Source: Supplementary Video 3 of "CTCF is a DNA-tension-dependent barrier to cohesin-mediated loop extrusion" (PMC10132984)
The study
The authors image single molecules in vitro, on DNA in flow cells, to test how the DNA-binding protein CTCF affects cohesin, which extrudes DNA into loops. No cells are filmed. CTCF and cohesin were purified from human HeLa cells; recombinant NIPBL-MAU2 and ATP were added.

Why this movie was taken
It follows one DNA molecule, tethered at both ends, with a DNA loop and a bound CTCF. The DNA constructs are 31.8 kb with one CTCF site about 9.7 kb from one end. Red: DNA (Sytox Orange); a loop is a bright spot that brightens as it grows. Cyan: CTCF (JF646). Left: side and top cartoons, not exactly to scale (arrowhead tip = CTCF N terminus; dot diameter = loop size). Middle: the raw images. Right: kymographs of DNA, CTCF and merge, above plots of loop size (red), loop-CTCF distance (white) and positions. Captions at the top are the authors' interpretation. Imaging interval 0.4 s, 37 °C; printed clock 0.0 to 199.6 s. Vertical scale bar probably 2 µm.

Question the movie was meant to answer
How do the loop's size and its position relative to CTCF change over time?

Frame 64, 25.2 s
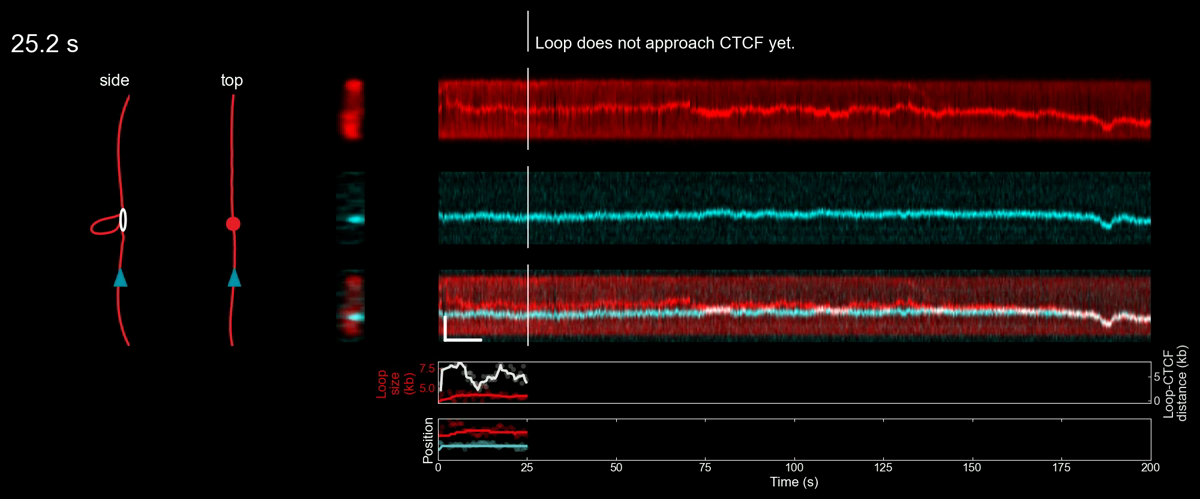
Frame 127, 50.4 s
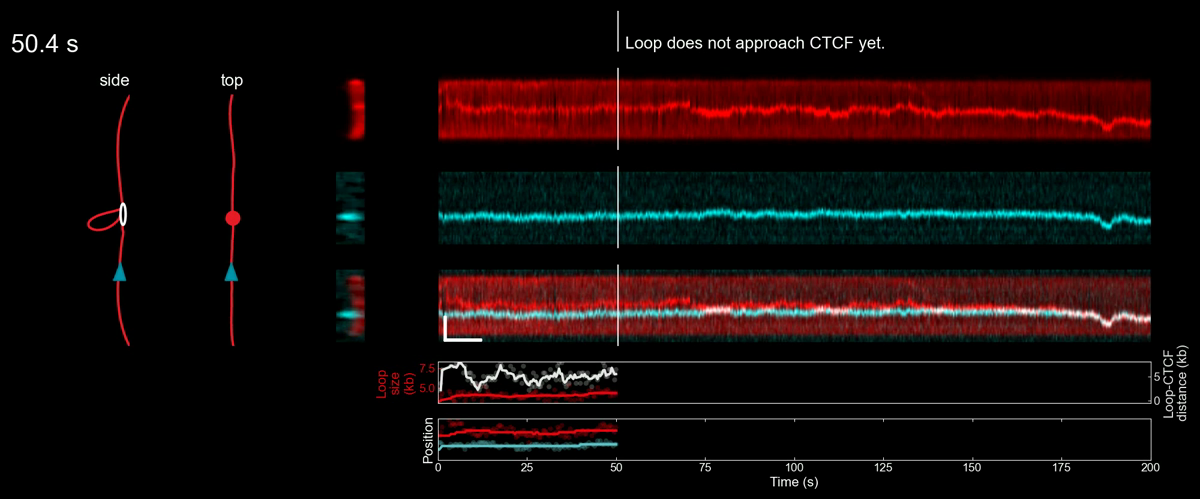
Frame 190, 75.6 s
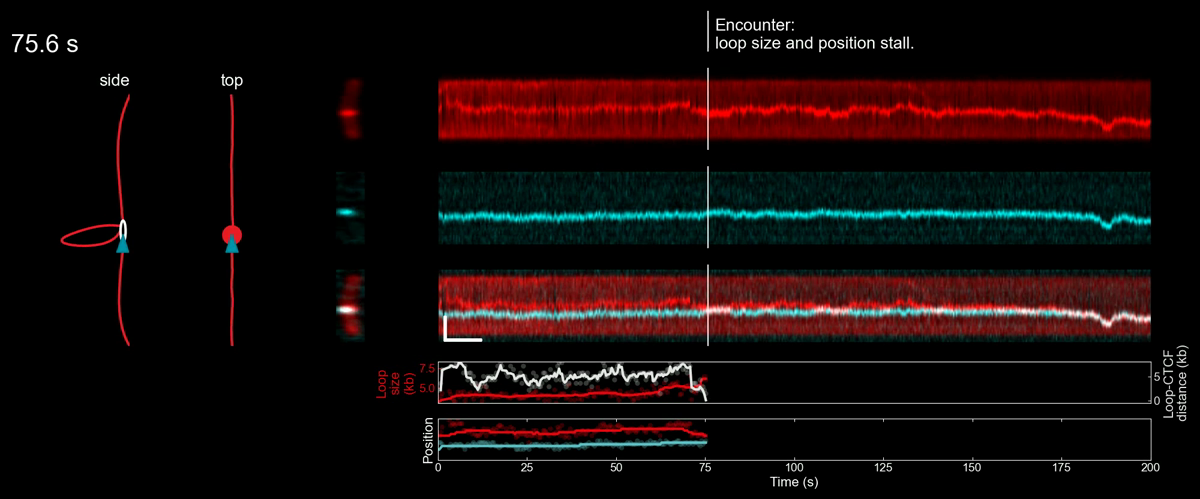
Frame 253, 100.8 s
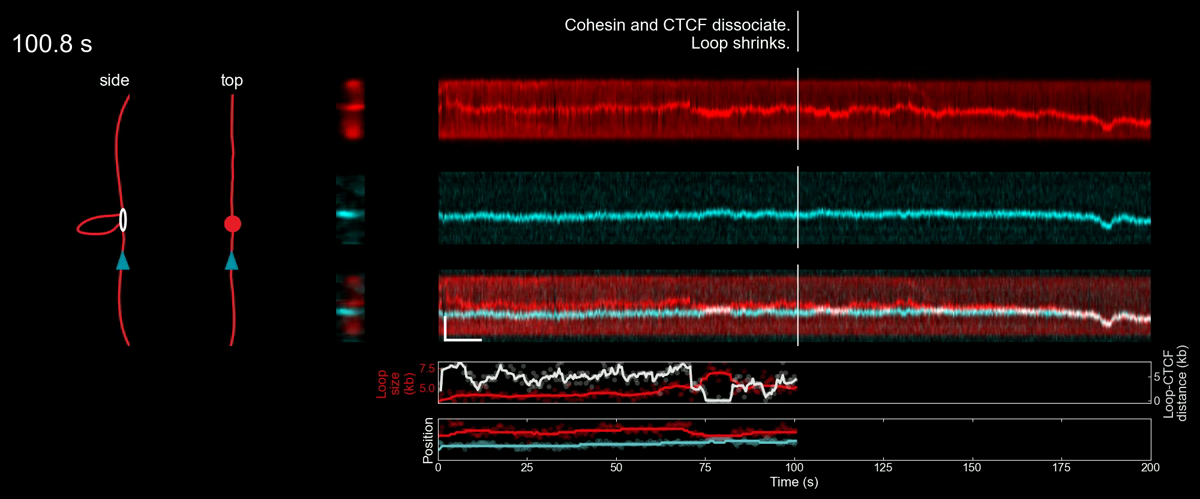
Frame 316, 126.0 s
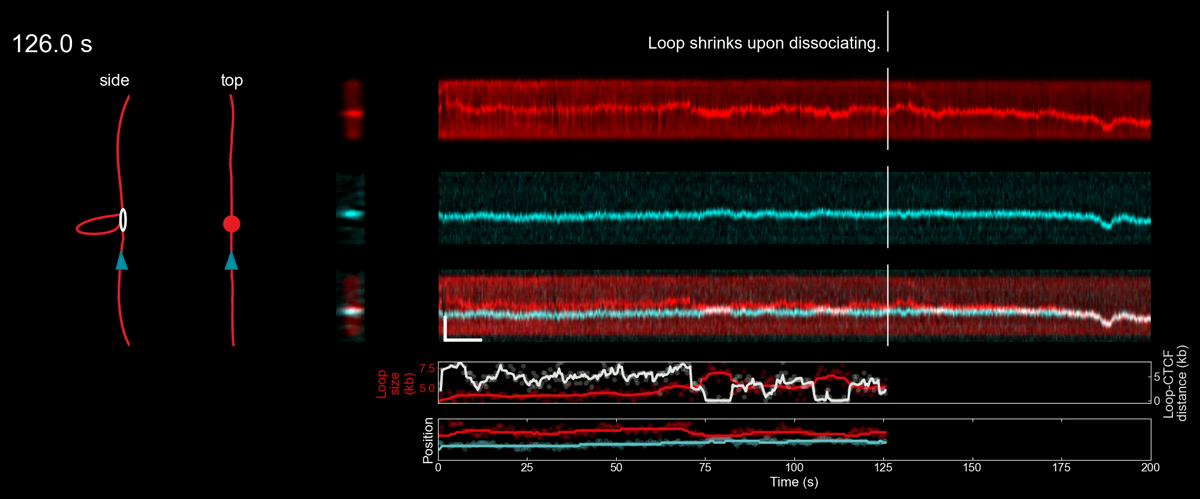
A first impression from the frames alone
Abrupt one-frame jump of the loop toward CTCF without loop growth. The DNA kymograph track ends abruptly near 71 s and resumes closer to CTCF. The distance trace drops by 4-5 kb in one 0.4 s step, while loop size is flat and the far side regains 2-3 kb. That far exceeds the 0.5-1 kb/s extrusion rate cited in the notes, so powered reeling cannot explain it. Inference: the loop base slipped or was handed over, letting DNA out on the far side and taking a similar amount in on the other, so loop size was conserved. The mechanically pulled position trace shows a gradual change only because it is smoothed. Alternatives are snapping of a transient tangle or the tracker changing to another DNA spot.

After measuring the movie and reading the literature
DNA loop jumps toward CTCF in one frame
In one event on one DNA molecule, a loop held by cohesin shifted about 0.4 micrometres (2-3 kb) toward CTCF within 0.4 seconds and stayed there, holding about the same amount of DNA a few seconds before and after, although a dip in the first frame means a brief partial loss cannot be excluded.

Cohesin normally enlarges a DNA loop by reeling in DNA, so the loop should move gradually. In this molecule the loop had drifted away from CTCF for about eight seconds; between 70.4 and 70.8 s it moved back in one frame. This is one event on one molecule, and no movie without CTCF is available for comparison.

The jump is seen directly. The spot moved 5.5 px (95% interval 4.8-6.2), about 0.4 µm, and stayed; it is the largest single-frame step between 40 and 180 s. There was no consistent second spot, and the DNA ends were steady, so bowing or a tracker switch does not explain it. Raw position and arm intensities give about 2.5 kb, not the 4-5 kb of the filtered plot.

Whether loop size was conserved depends on the window. Over eight frames the loop went from 3.2 to 3.0 kb, the far arm gained about 2.3 kb and the near arm lost about 2.1 kb. But the first frame is dim: 3.2 kb below baseline, a value that 1% of quiet windows reach; over two frames 4% do, over five 17%. CTCF is a second gauge, because it shifts when loop size changes. It did not shift measurably, which disfavours complete loss of the loop by about 2.5-3 SD but cannot exclude about 1 kb. Far-side slippage alone would have had to empty the loop to reach the new position. Powered reeling would need about 5 kb/s, against reported rates of mostly 0.5-1.5 kb/s.

The best inference is that cohesin briefly lost its grip and the loop slid (about 50%). A partial slip, perhaps with sliding, followed by fast regrowth is the main rival (about 35%). Neither mechanism was tested.

No other movie gives a clean one-frame, size-conserving jump (0 of 4). Videos 2 and 4 have looser relatives over 2-4 frames; the fast shifts in Video 1 either lose DNA or come with CTCF movement.

The paper plots this drop in Extended Data Fig. 8a without discussing it, and describes direction switching and one-frame loop shrinkage after CTCF release. A later modelling paper says loop sliding, diffusion and slipping were seen by Barth et al., which I could not open. The jump is real, but it is most likely one more example of a known kind of behaviour.

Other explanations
1. Partial one-sided slip, perhaps with sliding, then regrowth from the CTCF side (about 35%). FOR: frame 178 and two-frame loss; step-wise losses are established; loop grows from the near side by 76 s. AGAINST: far-side release alone would need to empty the loop to put the spot there (5.2 to 0 kb), CTCF did not shift as that predicts, and signal recovers within about three frames, faster than extrusion.
2. Two loops or a second cohesin (about 5%): no consistent second spot, but a small unseen loop is not excluded.
3. Release of a tangle or surface-stuck loop (about 5%): sideways motion was normal, against sticking; tangle untested.
4. Powered reeling alone (about 3%): too fast and does not return DNA to the far arm.
5. Bow, drift or display artefact (about 2%): ends and CTCF did not follow the spot.

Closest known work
Nearest opened: the source, PMC10132984. Same: loop position and size change within one 0.4 s frame. Differs: those events follow release from CTCF and lose DNA; here no preceding contact and no lasting loss.
PMC13370939 (opened for passages): model paper stating that 'loop sliding was observed in a recent single-molecule experiment' and that growth is interrupted by 'free diffusion and slipping', citing Barth et al., Cell 2025. That paper was not found in the searches and not opened, so how closely it matches is unknown.
PMC8313234 (opened for passages): cohesin 'slipping state' with loose DNA contact; model only.
PMC10132971 (opened for passages): Smc5/6 one- or two-sided extrusion from arm lengths; no such jump in passages seen.
PMC9170158 (opened, no match).
Left as new: only one single-frame, 2-3 kb example near CTCF.

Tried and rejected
My first claim that Video 1 repeats the event: withdrawn after a check. My first CTCF interval (CI -0.75 to +0.6): placebo windows show wider noise, so evidence against a slip is weaker than first stated. A check's automatic candidates in Videos 1, 2 and 5 include tracker errors (20-33 px steps) and multi-frame moves; I inspected Video 2 (frame 115), Video 4 (50) and Video 5 (218, 247, 250). First-reader size of 4-5 kb: rejected. Surface sticking: no reduced sideways motion. Steps before 40 s in this movie: ignored, tracking unstable. 'Loop sliding is new': rejected after a check.

